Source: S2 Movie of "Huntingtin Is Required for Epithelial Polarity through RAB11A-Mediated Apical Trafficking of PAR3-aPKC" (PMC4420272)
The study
The authors ask whether huntingtin (HTT), the protein mutated in Huntington disease, has a role in apical-basolateral polarity and lumen formation in epithelia. They use mouse mammary gland and 3-D cultures of MCF-10A and MDCK cells. In Matrigel, single MDCK (dog kidney) cells normally grow into a cyst, a one-cell-thick sphere around a central lumen.

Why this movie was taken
It is the first of two knockdown movies, to be compared with a control cyst. The MDCK cells stably express shHTT1, a short hairpin RNA against dog HTT. A 4-day cyst was given FM4-64 (4 µM, 30 min), a lipophilic dye that labels membranes and vesicles taken up from them. One greyscale panel shows dye fluorescence as a maximum projection of 50 spinning-disk confocal planes (spacing 0.6 µm in the caption, 1 µm in the methods). Imaging was every 5 min for 2 h, but this file has only 4 frames, so their exact times are unsure. No clock or scale bar.

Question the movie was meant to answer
Where does the dye go over time in a cyst with reduced HTT?

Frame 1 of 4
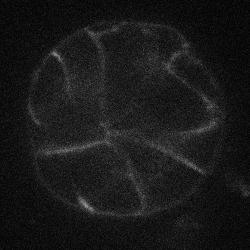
An MDCK cyst is an epithelium curled into a ball: basal surfaces face the Matrigel, lateral surfaces join neighbours, and apical surfaces should line a central lumen. To build that lumen, cells normally take up apical proteins from the matrix-facing surface and carry them in Rab11-positive recycling endosomes along microtubules to a shared apical site (PMC4822036). HTT is known from other work as a scaffold that binds dynein and, through a partner, kinesin (PMC3610688), so depleting it could disturb this traffic. FM4-64 tests the route: it fluoresces in the outer leaflet of the plasma membrane and cannot readily flip across, so it should enter cells mainly by endocytosis and then report where the vesicles go.

At this point most of the dye still appears to be at the cell surface. It outlines the basal perimeter and, more strongly, several lateral contacts, where two membranes lie together and the dye has probably seeped between cells. The cytoplasm holds only faint haze, without distinct bright vesicles, so little uptake is evident. Several contacts converge near the centre without an open lumen, and a few large, unequal cells seem to fill the ball. The paper's control cysts look different from their first frame: short lateral contacts surround a wide, dark central space, which is also missing in the cyst made with the second hairpin. That fits impaired lumen formation before any dye was added, though one cyst per condition is a small sample and a small lumen could lie at another depth.

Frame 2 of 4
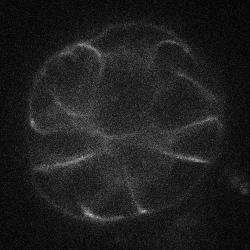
The knockdown cells still hold FM4-64 most strongly at their lateral contacts and parts of the basal membrane, but the inside of the cyst is filling: the cytoplasm is about 35-40% brighter and the contacts nearly 30% brighter, while the typical basal membrane is unchanged. Dye is therefore probably still passing from the matrix side between and into the cells. The extra cytoplasmic haze, strongest around the converging contacts, could be small endosomes below resolution, though out-of-focus membrane may contribute. No bright vesicle cluster or dye-lined lumen has appeared, so no wave of dye toward a shared apical site is seen.

The epithelium itself is not static. Most of the bright contacts have turned together by about 8 degrees around the cyst centre, while specks in the surrounding matrix hardly moved, so the cyst is probably turning as a unit within its matrix. MDCK cysts can do this by collective migration (PMC12714399). A wedge-shaped cell between two contacts also narrowed slightly, and contacts on one flank do not fit the common turn, which suggests local remodelling or a small tilt. The thin, sharp contacts look more like an optical section than a deep projection, so vesicles or a lumen at other depths could be missed.

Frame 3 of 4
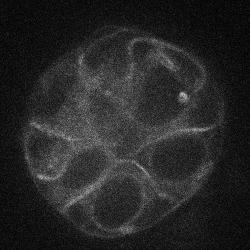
The cells have now taken up more FM4-64: the cytoplasm is about half again as bright as in the previous frame, while the contacts gained only about a fifth, leaving dark ovals that are most likely nuclei, which endocytic vesicles cannot enter. Because the dye does not readily cross membranes, this haze probably reflects many small endosomes, perhaps with some dye passed on to other internal membranes. One bright, ring-like body beside a probable nucleus looks like a large endosome or vacuole, though a tiny pocket between cells is possible.

Uptake therefore continues with HTT reduced, but delivery looks unfocused. The dye is spread around nuclei and through the cell centres, and the lateral contacts still meet without a dye-lined lumen. In the control movie at the same point in the series, a sharp bright line of dye already rings the central lumen. The difference fits a defect in directing vesicles apically rather than in internalizing them, but this cyst shows no open lumen to receive the dye, so delivery and lumen formation cannot be separated.

The cyst has probably turned further in the same sense, by about 26 degrees: after that turn several of the main contacts fall back into register, so part of the cell pattern has persisted. The remaining contacts do not match, and a speck in the matrix has left the view, so some rearrangement or a change of depth came with the turn.

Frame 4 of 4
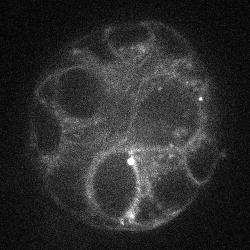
The knockdown cells now hold part of their FM4-64 in distinct compartments, as expected when endosomes fuse and dye concentrates in sorting or late endosomes, or lysosomes. Small puncta are scattered through the cytoplasm, and one intense round body lies on the bright rim of a dark oval, along a strand that may be a lateral contact. A second cluster sits at the strand's basal end, and a compact spot lies near the cyst's outer edge. The oval is most likely a nucleus in a thin shell of dye-filled cytoplasm, but its rim includes the brightest strand in the cyst, so an off-centre, dye-lined pocket is possible.

These stores do not share one apical destination: no dye-lined lumen is visible at the centre, which remains filled with hazy cytoplasm. Three control cysts from the paper end with dye along the edge of a central lumen, whereas a cyst with the second hairpin ends like this one, with haze and scattered bright bodies. The comparison strengthens the reading that uptake continues while focused apical delivery is lost, perhaps because motor-driven transport is weakened without enough HTT. The absence of a central lumen could contribute, and the brightest body could still be a small misplaced lumen or dying-cell debris.

No single turn of the cyst brings the contacts back into register this time, so neither this body nor the earlier ring can be tracked, and changing depth could have brought existing vesicles into view.

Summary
MDCK cells build a lumen by taking up apical proteins from the matrix-facing surface and sending them in recycling endosomes to a shared apical site. FM4-64 follows the membrane part of this route. In frames 1 and 2, this HTT-knockdown cyst held its dye most strongly on lateral contacts and parts of the basal membrane, while the interior had already begun to brighten. By frame 3 the cytoplasm had brightened around dark probable nuclei, which suggests endocytosis into many small vesicles, and one ring-like body had appeared. By frame 4 dye was also in scattered puncta and a few intense bodies, probably endosomes that had fused or matured. Across the movie the cytoplasm became about 2.5 times brighter, while the typical basal membrane showed no steady rise. No clear central, dye-lined lumen appeared. Meanwhile the cyst probably turned in its matrix, by about 8 degrees between frames 1 and 2 and 26 degrees in the same sense between frames 2 and 3; by frame 4 the contacts could no longer be matched. Imaging was planned for 2 h at 5-min intervals, but these four frames have no reliable times, so only their order is firm and no uptake rate can be given.

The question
The dye goes from the cell surface (frames 1 and 2) to diffuse cytoplasmic signal around probable nuclei (frame 3), then partly to scattered puncta and a few bright bodies (frame 4), while some stays at the contacts. It does not visibly gather at one central apical site. In three control movies of the paper the dye instead comes to line the edge of a central lumen, and a cyst with a second hairpin repeats the scattered pattern, which makes an off-target effect of one hairpin less likely. Uptake therefore continues with HTT reduced, and poorly directed delivery is the simplest reading. However, the controls already had an open lumen at the first frame and the knockdown cysts did not, so the movies cannot tell failed transport from the lack of an apical site to receive it. The sharp contacts suggest limited depth, so a lumen elsewhere could be missed, and there is only one cyst per movie.

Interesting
1. In frames 1 and 2, the lateral contacts on one side of the cyst fade toward the centre, while the contact opposite stays bright much of the way in. Junctions or tight cell packing may slow dye entering from the matrix along some contacts. Confidence is low, because tilted contacts also look dim and not all contacts fade. Staining ZO-1 and adding a fluorescent dextran outside the cyst would test this.

2. In frame 4, a large rounded region, less dark than most of the probable nuclei, has puncta around its edge and a few inside. It could be a large nucleus, a mitotic cell that has lost its nuclear envelope, or an off-centre lumen. Confidence is low. A DNA marker with podocalyxin staining would separate these.

3. The cyst seems to rotate in its matrix although it has no clear lumen: the contacts turn in the same sense over two successive intervals, while specks in the matrix hardly move over the first. MDCK cysts are known to rotate collectively in Matrigel (PMC12714399), so this movement may not need a finished lumen. Confidence is moderate for the turn, and low for its speed and cause, because some contacts also changed and the depth may have shifted. Tracking labelled nuclei in full stacks, in control and knockdown cysts, would tell rotation from rearrangement or focal drift.

